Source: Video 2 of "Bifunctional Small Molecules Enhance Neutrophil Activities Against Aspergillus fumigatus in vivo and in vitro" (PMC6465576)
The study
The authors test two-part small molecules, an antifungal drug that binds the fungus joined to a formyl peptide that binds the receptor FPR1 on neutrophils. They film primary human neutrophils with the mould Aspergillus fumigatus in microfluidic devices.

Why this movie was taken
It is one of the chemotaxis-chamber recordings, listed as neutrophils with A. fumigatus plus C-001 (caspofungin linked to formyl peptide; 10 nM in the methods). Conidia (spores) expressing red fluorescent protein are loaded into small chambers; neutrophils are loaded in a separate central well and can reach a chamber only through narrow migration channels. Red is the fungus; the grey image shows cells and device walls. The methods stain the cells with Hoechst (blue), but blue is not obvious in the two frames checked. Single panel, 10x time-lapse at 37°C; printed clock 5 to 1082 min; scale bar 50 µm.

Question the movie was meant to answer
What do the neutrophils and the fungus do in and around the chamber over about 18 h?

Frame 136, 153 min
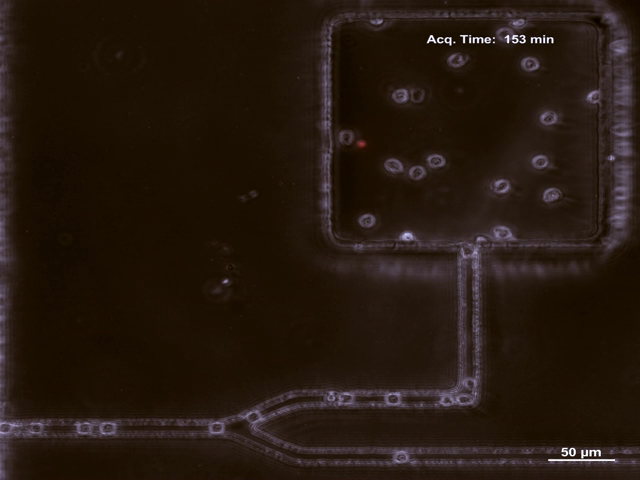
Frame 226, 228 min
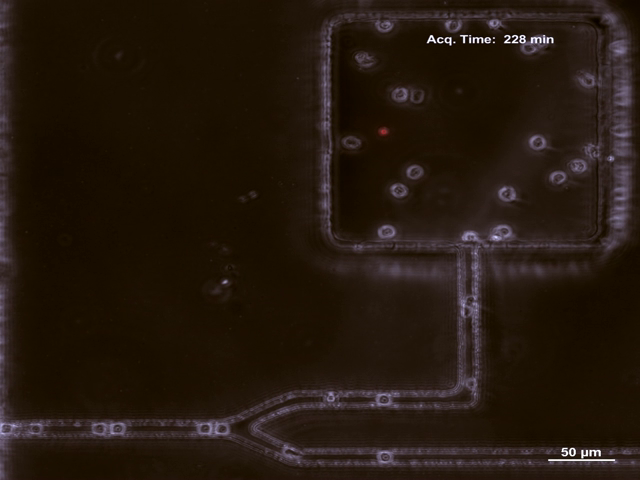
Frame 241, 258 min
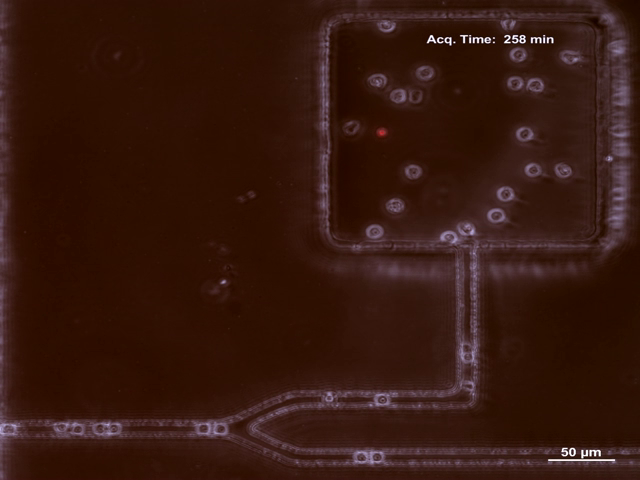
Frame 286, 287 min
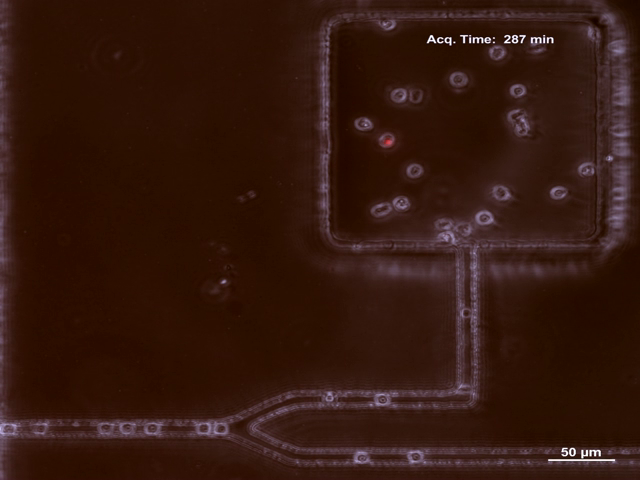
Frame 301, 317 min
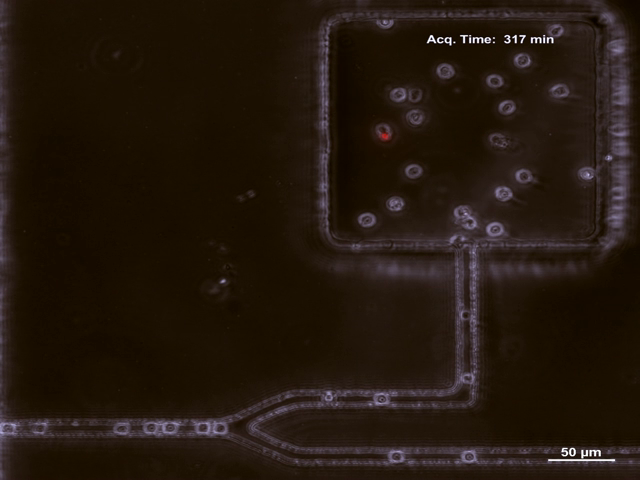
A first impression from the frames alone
A neutrophil carries one conidium across the chamber, gives it up after about two hours, ignores it, and a neutrophil later retakes it. Seen: the RFP body sits within a cell outline from 35 to 110 min, lies at the cell edge and then outside it by 153 min, is bare from 198 to 258 min, and is inside an outline again by 287 min. Up to three neutrophils stand within about 10 to 20 µm at 168 min, yet none holds it. Known: phagocytes can sometimes expel live fungi without lysing, and neutrophils can also carry particles bound to their surface. Inference: this is either non-lytic expulsion or reversible surface carriage, followed by a refractory period of about 100 min before rebinding. Any peptide-caspofungin on the wall could alter grip, but that is speculative. Fate after release is rarely followed in one conidium through to hyphal growth.

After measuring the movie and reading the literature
A fungal spore carried, dropped and recaptured once
In one recording, one mould spore travelled with a human neutrophil, then lay bare for about two hours, was covered again by a neutrophil, and later sprouted within that cell's outline; whether it was ever truly swallowed is unknown.

What cannot be settled comes first. Nothing here marks inside from outside of a cell, pictures are 15 min apart, and there is one conidium in one movie. So whether the spore was swallowed, whether its first carrier survived, and whether C-001 matters are all untested.

What is seen is clear. The file holds 73 distinct pictures. One red Aspergillus fumigatus conidium is present, and only one, in 26 of 26 pictures checked at two thresholds. It lies bare at first, is met by a neutrophil by 35 min, and one picture later is at the far wall, about 123 µm away, within a cell outline. It stays within a cell outline through 110 min, sits at the drawn-out tip of the cell at 138 min, and is outside by 153 min. It shifts about 18 µm more by 168 min, then stays still until a cell covers it at about 273 min. From then on it moves with the cell and hours later germinates within that outline. While bare it is also a separate bright spot in the phase signal, so colour misalignment is not the cause. Its red signal rises while bare, which fits a living conidium, confirmed by the later hypha.

The first reader offered expulsion or surface carriage, then a refractory period. The pictures cannot separate the first two. Exit by a stretched tip and the later shift lean towards carriage; the position inside the outline leans towards uptake, but may be overlap above or below. The refractory period is not supported: after 168 min no sampled cell came within 14 µm, and about 60% of comparable spots also had no contact for that long. Against my own reading, the shift at 153-168 min may be a brief touch without capture.

Repetition is lacking: 0 of 1 testable movie. In S1 no clear release was seen, but clumps hide single spores, and the automatic test failed its positive control.

The source paper plots recruitment, activation and growth. Figures 2, 6 and S2-S5 and the passages read show no release or recapture. The kind of event is known: in zebrafish, neutrophils drop A. fumigatus conidia that a second neutrophil takes up, and mouse neutrophils expel Cryptococcus without lysis. What remains new is one human-neutrophil example followed to a hypha: a lead, not a general property of these cells.

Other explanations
(1) Overlap without grip: ~3%; against it, travel of ~123 µm and later co-movement. The 35-50 min step is one unsampled jump, so carriage there is inferred from its ends. (2) Channel misalignment or focus: <2%; the bare conidium is seen in phase. (3) Two conidia: ~2%; one red object in 26 of 26 pictures. (4) Donor death freeing the conidium: ~7%; against it, intact cells beside it at 138, 153 and 168 min and no debris there; for it, the donor is not followed later. (5) Fungal or neutrophil refusal for ~100 min, as an addition to the best reading: ~7%; chance non-contact is the commoner outcome, but the displacement at 153-168 min may be a touch without capture. (6) C-001 altering grip: cannot be tested.

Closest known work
PMC6746390 (passages opened), nearest: in zebrafish, S5A Fig/S7A Movie describe A. fumigatus conidia dropped by a neutrophil that departs, then taken up by a second neutrophil (two examples in one field). Same: drop-off, extracellular phase, neutrophil reuptake. Differs: in vivo, triple-mutant conidia; no germination fate in the passages read; the images themselves were not seen. Left as new: one human-neutrophil example on a chip, with a ~2 h bare phase and germination after recapture. PMC6734394 (passages opened): non-lytic exocytosis of Cryptococcus from mouse neutrophils; no reuptake in passages read. PMC3430864 (abstract only): Candida expelled from macrophages. PMC5508861 (passages opened) and PMC13688402 (passages opened): live imaging of human neutrophils with A. fumigatus conidia; no release found in passages read.

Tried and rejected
Refractory period: tested against chance non-contact and not needed. The first mask counted the conidium as a cell; a 100-px cut fixed it. Automatic distances in a check missed the cell covering the conidium in the main movie (frame 263: 25.4 µm reported, 0 true), so that run failed its positive control and is not used as evidence of absence; its two late S1 flags were cell-associated by eye. Red brightness as a sign of being inside: not usable, since held values (533-1530) are below the bare values after release on the first hold, but no drop follows recapture (2771, 2675, 3098). Checks gave no output, a check failed. Drift, repeated frames, misalignment and a second conidium were checked and do not explain the event.

